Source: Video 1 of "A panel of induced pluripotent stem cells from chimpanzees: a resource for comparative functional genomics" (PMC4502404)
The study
The authors reprogram fibroblasts from seven chimpanzees into induced pluripotent stem cells (iPSCs) with episomal plasmids, test the lines for pluripotency, and compare their gene regulation with that of human iPSCs.

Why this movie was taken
It is part of the tests of whether the lines can be steered into chosen cell types. Cells of chimpanzee line C7 were put through a published cardiomyocyte differentiation protocol, enriched in glucose-free medium with lactate, and later kept in galactose medium. After 25 days of differentiation they were loaded with the calcium dye Fluo-4 AM (5 µM, 15 min), washed once and imaged live on an EVOS FL microscope. Green is the dye signal (brighter when calcium rises; the caption calls it GFP labelled). The first frame is green fluorescence and the last is grey transmitted light, apparently of the same field; when the view changes is not stated. No stimulus is mentioned. Frame interval and scale are not given.

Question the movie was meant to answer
How do the calcium signal and the shape or position of these differentiated cells behave over time?

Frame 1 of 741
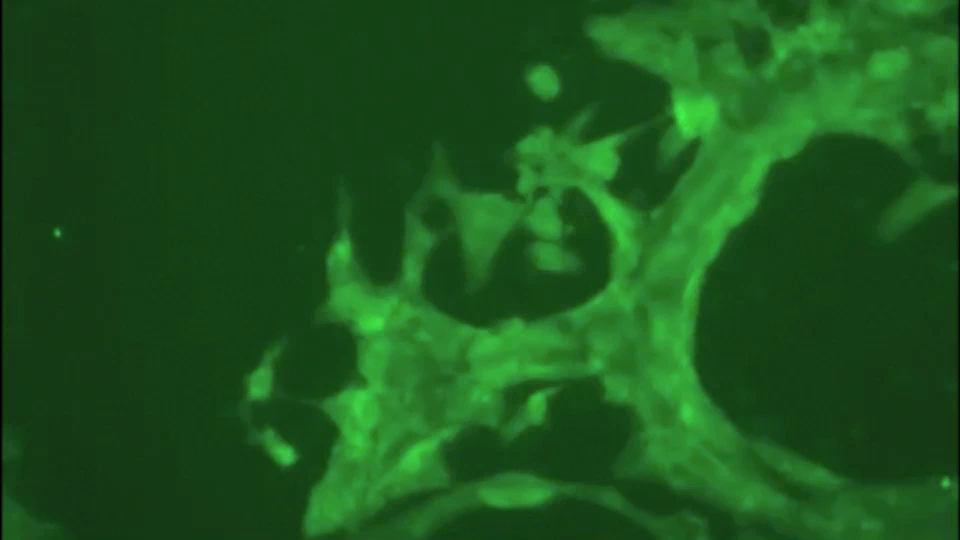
These are chimpanzee iPSC-derived cells, 25 days into cardiomyocyte differentiation, that have knitted themselves into a branching sheet of cords around open, cell-free gaps. The smooth, concave edges of those gaps and the elongated cells aligned along the cords suggest tissue under tension, pulling between its attachment points. Lactate without glucose favours cardiomyocytes, which can oxidise lactate, but the frame alone cannot prove each cell's identity.

In cardiomyocytes generally, an action potential opens L-type calcium channels, the entering calcium triggers release from the sarcoplasmic reticulum through ryanodine receptors, and calcium binding to troponin lets the myofilaments shorten. SERCA and sodium-calcium exchange then clear it. Gap junctions pass the depolarisation on, so connected cells fire together, and immature iPSC-derived cells often pace themselves. With no stimulus mentioned, the movie tests whether these cells do so.

Fluo-4 fills nearly all the cells, showing that they took up and de-esterified the dye, as living cells with intact membranes do. Signal is moderate along the cords and stronger in a few cells, which could reflect higher calcium, thickness or dye loading. One frame cannot say whether this is rest or part of a transient. Several cells at the margin are isolated or joined only by thin processes, so they may not share the network's rhythm.

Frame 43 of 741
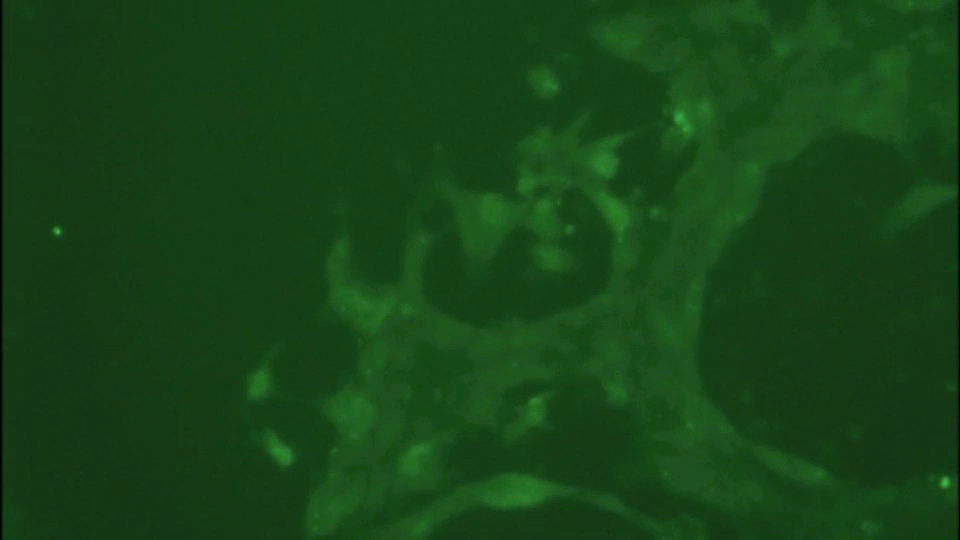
The connected cords are clearing calcium together: Fluo-4 signal drops steeply at first, then levels off until the cords barely stand out from the background. That decelerating fall fits the decay phase of a calcium transient, probably with SERCA returning calcium to the sarcoplasmic reticulum and sodium-calcium exchange exporting the rest. The first frame, where I called the cords' signal moderate, therefore probably caught them at raised calcium.

The tissue also seems to relax as calcium falls. The edge of the thick cord along the large gap moves outward, toward the gap, by less than a tenth of the cord's width, mostly before frame 21, then settles. Calcium leaving troponin would release the myofilaments and let the stretched cord lengthen, although a fading edge can mimic a small shift.

Dimming runs through all the cords with no obvious travelling front, as expected of electrically coupled cells, though the sampling could miss a fast wave. The isolated marginal cells and the arched cell beside the lower gap fade proportionally less, so they may be uncoupled or non-myocytes. The isolated round cell above the network dims too. Bleaching could contribute, but alone it should dim cells more evenly; a renewed rise would settle this. The bright specks remaining in a few cells are probably dye trapped in organelles.

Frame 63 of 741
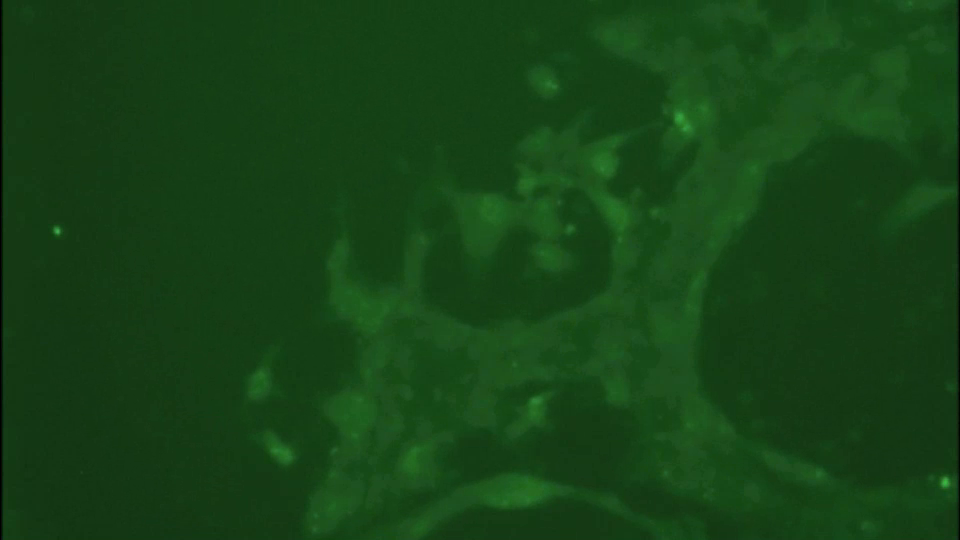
The network now appears to be resting between transients: Fluo-4 signal in the cords declines only slightly further and settles near a floor, with no cell or cord brightening again. That slow tail after the earlier steep fall fits cytosolic calcium approaching its diastolic level, where pumping and export roughly balance leak, although bleaching could account for some of this last small loss.

The gap edges and the thin processes stay in place, as expected of relaxed myofilaments with little calcium bound to troponin. If these cells pace themselves, their membranes are probably drifting slowly toward threshold now; in other iPSC-derived cardiomyocytes, weak inward-rectifier current and funny current favour this drift (PMC8235371), but Fluo-4 does not report voltage. The arched cell and the isolated marginal cells do not pulse, but they keep losing signal while the cords sit at their floor. Heavier dye loading alone would leave them steadily bright, so they are probably still clearing calcium, more slowly than the cords; whether they are coupled myocytes stays open.

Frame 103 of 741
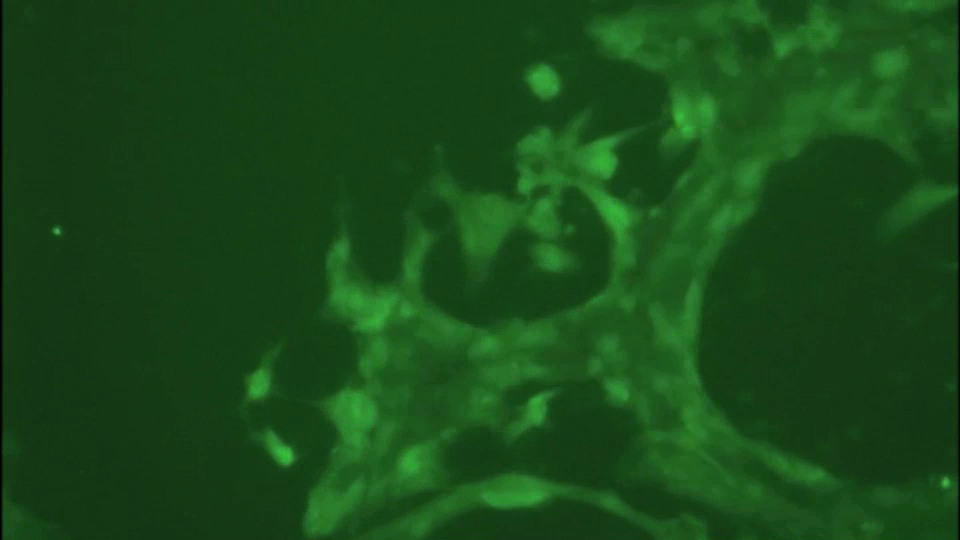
The network has fired a new calcium transient, so it is active with no stimulus mentioned, and bleaching cannot explain the earlier dimming. Fluo-4 stays near its floor, jumps across the cords by frame 83, peaks around frame 90 and is already falling. A fast, shared rise followed by slower decline fits excitation spreading through gap junctions and triggering sarcoplasmic reticulum release, then clearance by SERCA and sodium-calcium exchange; blocking L-type channels or SERCA abolishes such transients in human iPSC-derived cardiomyocytes (PMC3069979).

The cord contracts with this transient. Its edge along the large gap draws inward by less than a tenth of the cord's width, mostly between frames 83 and 87, holds to about frame 93 and has nearly returned by frame 103. At frame 83 calcium has made about four fifths of its rise but the edge only a fifth of its shift, so calcium leads shortening, as in other iPSC-derived cardiomyocytes (PMC5754453). At matching Fluo-4 levels the edge lies further in during the fall than during the rise, so brightness alone does not explain the shift.

The isolated round cell above the network brightens by frame 76, before the cords. It may pace itself or drive its neighbours through an unseen contact; one beat cannot decide.

I earlier suspected that the marginal and arched cells might be outside the rhythm, but they now rise too. They hold their signal while the cords dim, so these cells probably share the excitation but clear calcium more slowly.

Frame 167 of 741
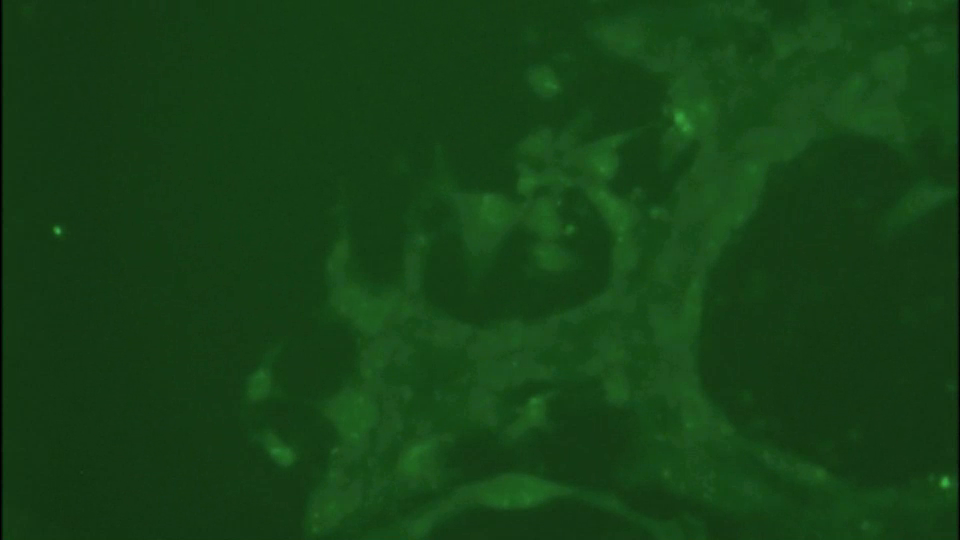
The network has cleared this second transient and returned to diastole. Fluo-4 in the cords falls steeply until about frame 115, nears its floor by frame 125, then barely changes. This repeats the first decay, so the cells seem to reset calcium reproducibly after each beat, probably by SERCA refilling the sarcoplasmic reticulum while sodium-calcium exchange exports what entered.

The cord finishes relaxing as well. Its edge along the large gap completes the last small part of its outward return by about frame 119 and then holds still, so mechanical rest and diastolic calcium arrive nearly together.

The two isolated marginal cells lag: they remain conspicuous at frame 124, when the cords have largely faded, and dim substantially only later. Their signal takes about 20 frames to fall halfway, against 10 to 12 in the cords. Their return to a low level supports slow clearance over fixed bright loading, perhaps because they have less SERCA or exchanger activity; that does not settle whether they are myocytes. The isolated round cell above the network also dims without firing again, so there is no sign here of faster independent pacing.

No new transient appears by frame 167, well over 70 frames past the peak, consistent with a slow rhythm.

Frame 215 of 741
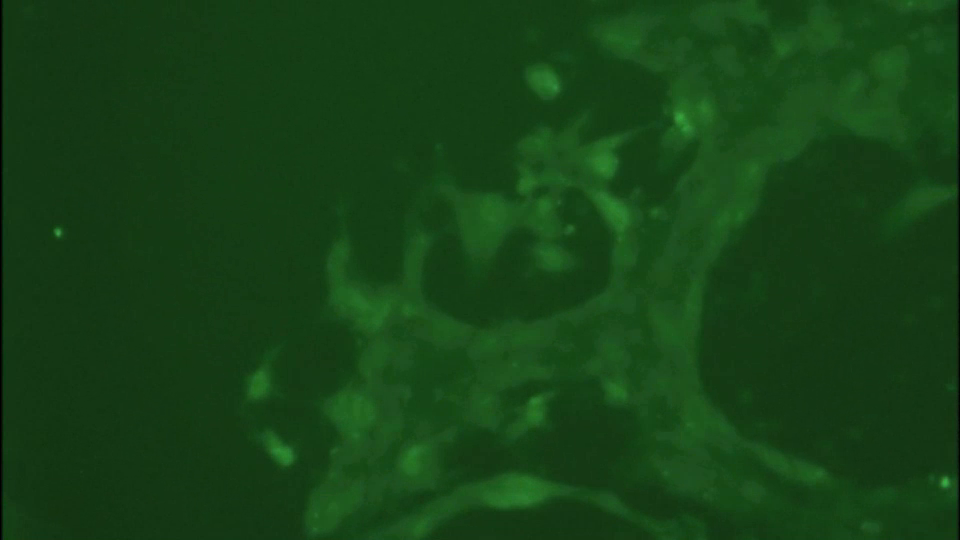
The network has fired a third transient and nearly cleared it, so its beating repeats. Fluo-4 leaps across the cords between frames 167 and 175, fades steeply through frame 191 and is close to its floor by frame 207. Its upstroke follows the previous one by about 87 frames, which supports a regular intrinsic rhythm with calcium recycling between beats. A few cells along the cord edges and the two marginal cells again rise with the network but dim later, so slow clearance looks like a stable property of those cells.

The cord contracts again with the transient: its edge along the large gap starts inward by frame 171, is furthest in around frames 177 to 179, when Fluo-4 has already peaked, and is nearly back by frame 197. The repeat, with calcium again leading, strengthens the case that each transient drives shortening.

The isolated round cell above the network stays dim throughout this shared beat, then brightens alone by frame 215 while the cords are resting. That rules it out as the driver of this beat, weakening my earlier suggestion, and argues for independent calcium release, probably without effective gap-junction coupling. Its last seen rise was near frame 76, so it appears slower than the network.

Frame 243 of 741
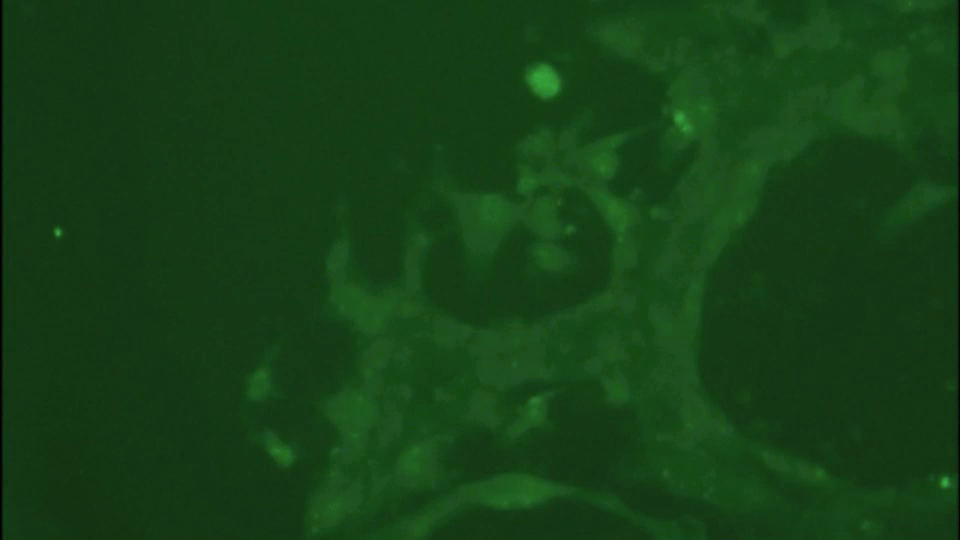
The coupled network rests in diastole while the isolated round cell carries out its own slow calcium rise. Fluo-4 in the cords sits near its floor with no new beat, as expected if the next one is due around frame 256, and the cord's edge along the large gap holds still. The two marginal cells keep dimming gradually, which again fits slow clearance after a shared beat.

The round cell's signal climbs through about frame 233, then stays high to frame 243. The cords needed eight frames or fewer to rise, so this ramp of about 20 frames argues against the same fast, action-potential-triggered release. The whole cell brightens together; the brighter streak along one side is already there when the cell is dim, so it is probably dye held in organelles and gives no sign of a wave. Slow release from internal stores through ryanodine or IP3 receptors, slow entry or weak clearance could each produce such a ramp. It could be a poorly coupled myocyte, a non-myocyte or a stressed cell. The neighbouring cells do not brighten with it, which strengthens the case that it is functionally uncoupled.

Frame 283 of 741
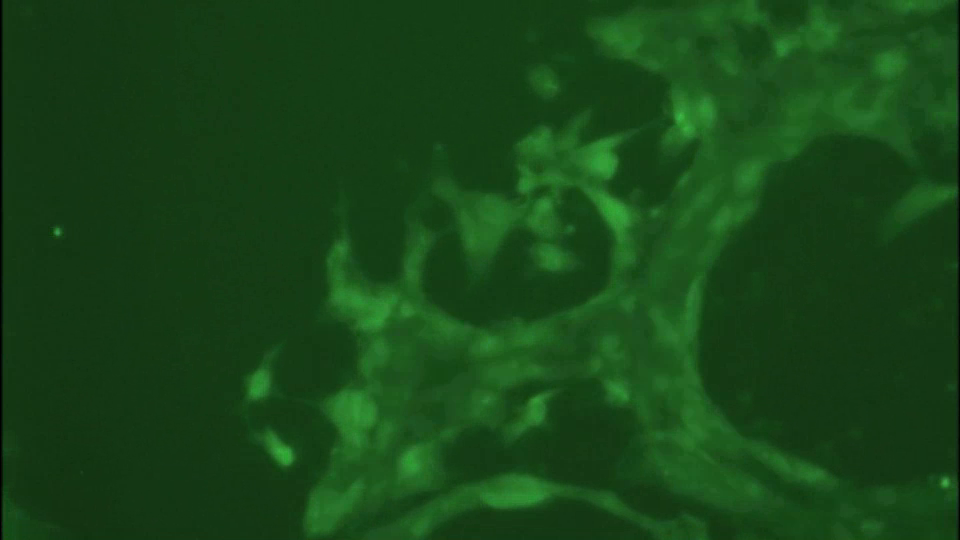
The network has fired its fourth transient, close to the predicted time: Fluo-4 stays at its floor until frame 250, jumps across the main cords by about frame 257, peaks around frame 263 and is well into decline by frame 283. Another gap of roughly 87 frames strengthens the case for a stable intrinsic pacemaker, though these frames do not locate it.

The cord contracts with this beat too. Its edge along the large gap has hardly moved at frame 257, when calcium is more than half risen, draws inward by frames 261 to 263 and is mostly back by frame 283, so shortening again follows calcium.

Cells do not share one time course. The thick cords rise and dim first, while the cluster above the round gap, the arched cell and the marginal cells rise more gradually and remain bright at frame 283. All start within the same few frames, so delayed excitation explains little of this; slower release and weaker SERCA or exchanger activity fit better. A thin process joins one marginal cell to the cords and may carry the excitation.

The isolated round cell starts falling near frame 249, just before the network rises, and keeps fading to its own floor through the beat without any new rise, further evidence that it is uncoupled.

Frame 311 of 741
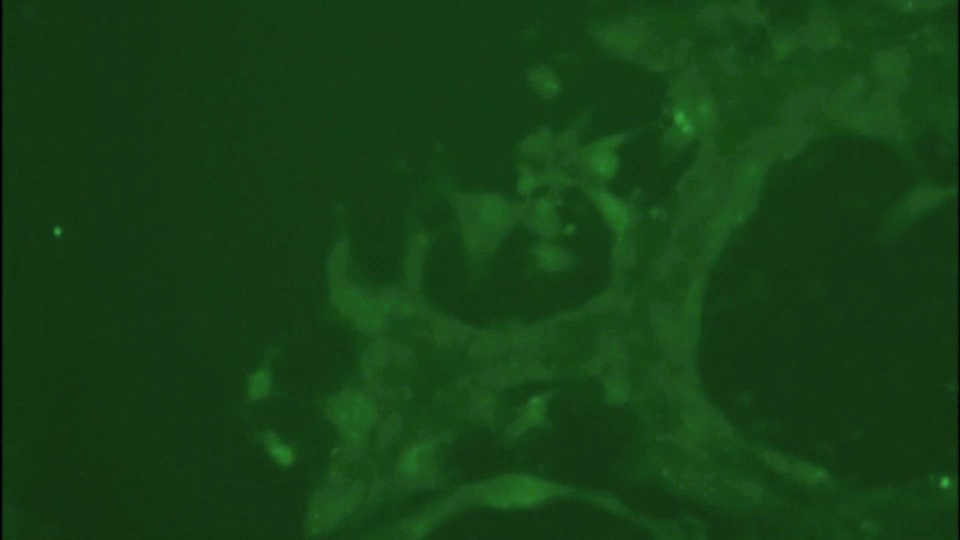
The network has cleared its fourth transient and is back near diastole. Fluo-4 in the cords loses most of its remaining excess by about frame 292, then creeps toward its floor through frame 311. This repeats the earlier decays, so removal by SERCA and sodium-calcium exchange probably slows as cytosolic calcium approaches the level where it balances leak.

The slower cells now follow. The cluster above the round gap fades soon after the cords, whereas the two marginal cells and the arched cell dim gradually and still stand out at frame 311. A merely delayed beat should show the same steep fall, only later; the marginal cells show no such drop, which favours weaker clearance, perhaps with stronger calcium buffering.

The isolated round cell makes no new rise, consistent with its slower, separate rhythm. The cord's edge along the large gap makes the last small step of its outward return by about frame 291 and then holds still, so the cord is mechanically relaxed too. If the rhythm holds, the next beat is due around frame 345.

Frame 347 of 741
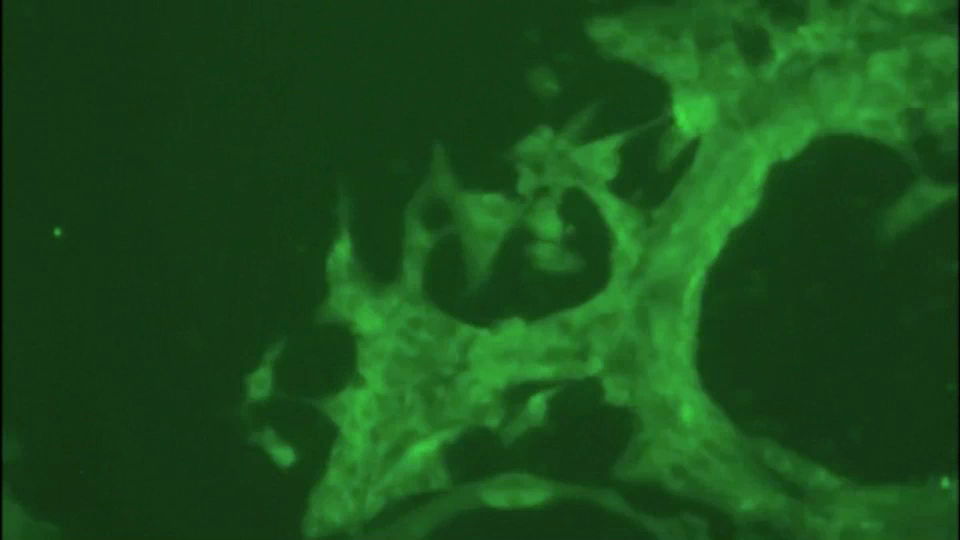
The network has fired its fifth transient, right when the rhythm predicted. The cords stay at their Fluo-4 floor through frame 341, then brighten everywhere by frame 347, so the interval is again just under 90 frames. Such regularity without a mentioned stimulus fits a stable pacemaker somewhere in or connected to this tissue.

Diastole itself is informative: cord calcium does not creep upward over the 30 frames before the beat. That fits a membrane reaching threshold and then triggering L-type entry and store release almost at once, although small local releases that help pace some cardiac cells could escape detection here. No front is resolved across the main cords, so the beat's origin stays hidden. Tissue at the two lower corners of the field is a little further along its rise at frame 345, which could mean an origin beyond the field or simply faster release there.

The cluster above the round gap has risen, but the arched and marginal cells show only modest increases so far, repeating their slower upstroke. The isolated round cell remains dim, still uncoupled. The cord's edge along the large gap is still at frame 345 and has started inward by frame 347, so a contraction is beginning just behind the calcium rise.

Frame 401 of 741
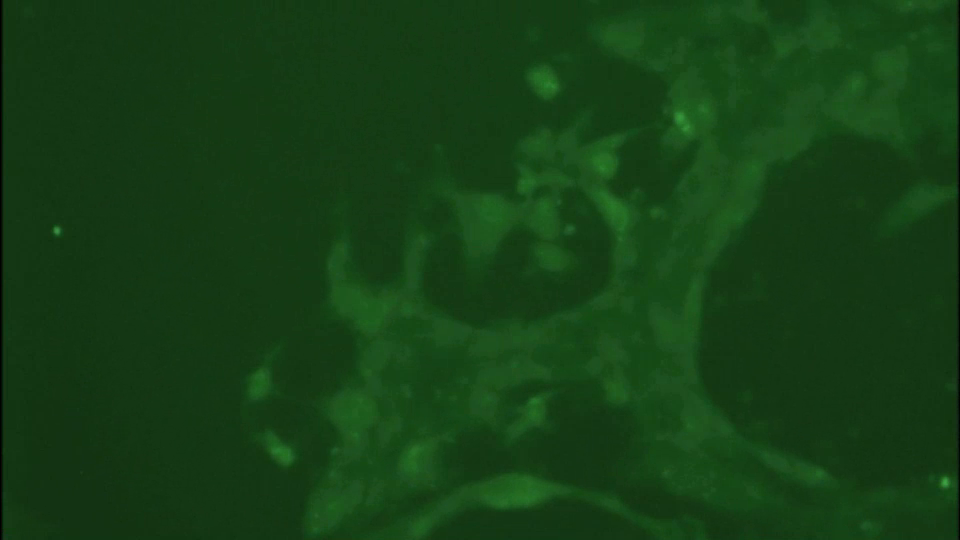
The network has completed its fifth transient and cleared it back to diastole. The cords are still near peak Fluo-4 at frame 356, lose much of their signal by frame 365 and approach their floor by frame 383. As in earlier beats, the thick cords empty first, while cells beside the round gap, the arched cell and the marginal cells stay bright longer, so their slow clearance looks like a lasting cellular property.

The cord's contraction runs its full course: its edge along the large gap is furthest in around frames 353 to 357, half returned near frame 362 and almost at rest by frame 375.

The isolated round cell rises too, but on its own schedule: it was dim at frame 347, brightens from about frame 350, peaks around frames 377 to 385 and is fading by frame 401. Its rises begin near frames 72, 212 and 350, about 140 frames apart, and fall at different phases of the network's cycle of 87 to 89 frames. I called it uncoupled; this near-regular spacing now suggests an independent slow oscillator, perhaps one that must refill its stores between releases.

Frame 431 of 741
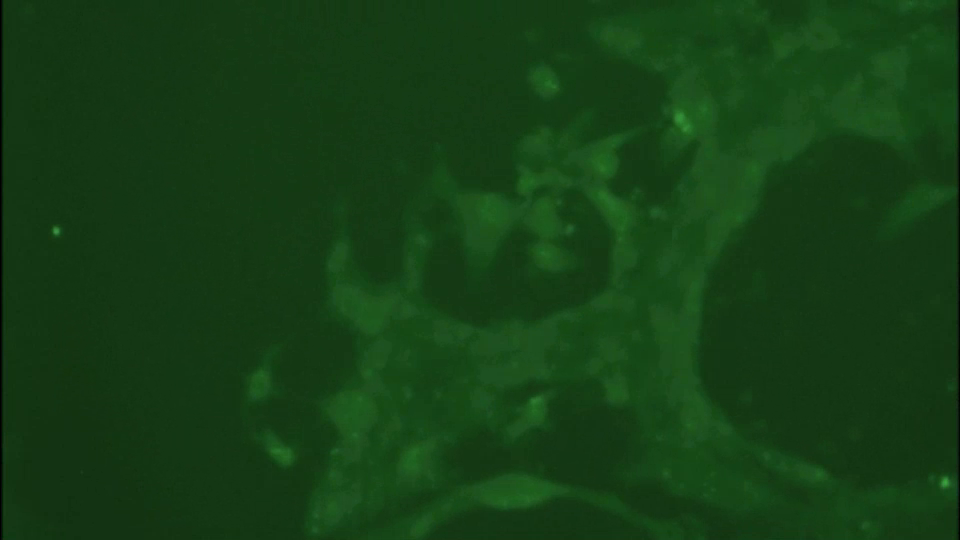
The network stays in diastole, with calcium in the cords held close to its floor. Fluo-4 there changes no more than the flicker between neighbouring frames through frame 431, and no cell starts a clear upstroke. Uptake, export and leak are probably near balance. The sixth beat is due about now, judging from the fifth upstroke between frames 341 and 347, so its absence does not yet break the rhythm. The flat baseline so close to the expected beat again gives no sign of a slow, tissue-wide calcium rise leading up to it.

The slow cells finish clearing: the two marginal cells and the arched cell dim gradually, with no second rise. The isolated round cell also continues the decline from its own release, and its fall, like its rise, is spread over tens of frames, as expected of slow store release and weak clearance. The cord's edge along the large gap holds still throughout. Because every transient so far moved that edge, its stillness is good evidence that the myofilaments are relaxed.

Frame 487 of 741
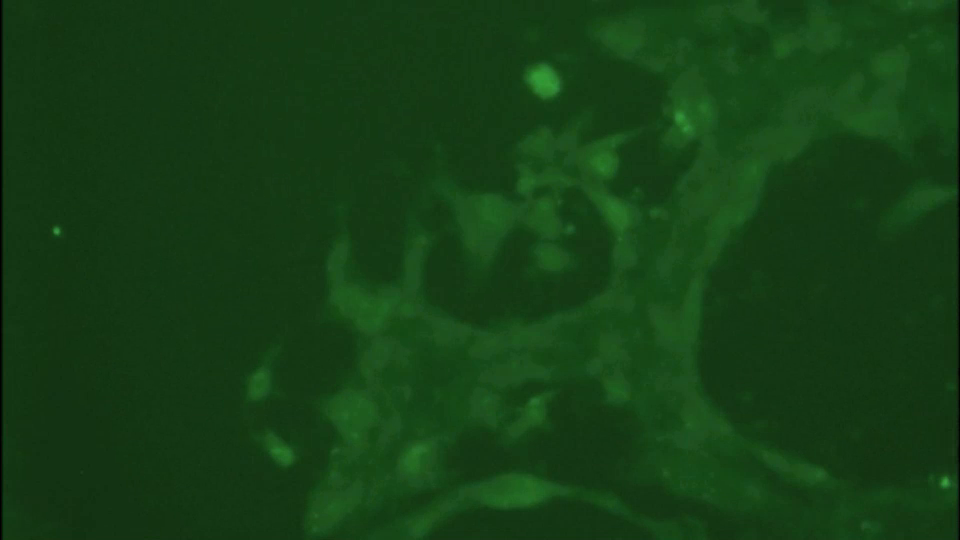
The network has fired its sixth transient and cleared it, on time. The cords leap from their Fluo-4 floor between frames 431 and 440, starting almost at once, about 88 frames after the fifth upstroke, so the rhythm has not slowed. They fade steeply through frame 459 and are nearly flat from frame 468. The thick cords again empty before the cells edging the round gap and the arched and marginal cells, so this difference in clearance persists.

The cord contracts and relaxes with the beat: its edge along the large gap moves inward just after the calcium rise, is furthest in around frames 439 to 443 and is close to rest by frame 459.

The isolated round cell stays dim through the network's peak, then brightens by frame 459 and remains high at frame 487. This rise begins near frame 456, only about 106 frames after the last one began near frame 350, so the regular 140-frame oscillator I proposed does not hold. Less regular release from stores fits better. Its last two rises followed network beats, but earlier beats brought no such response, so coincidence remains likely.

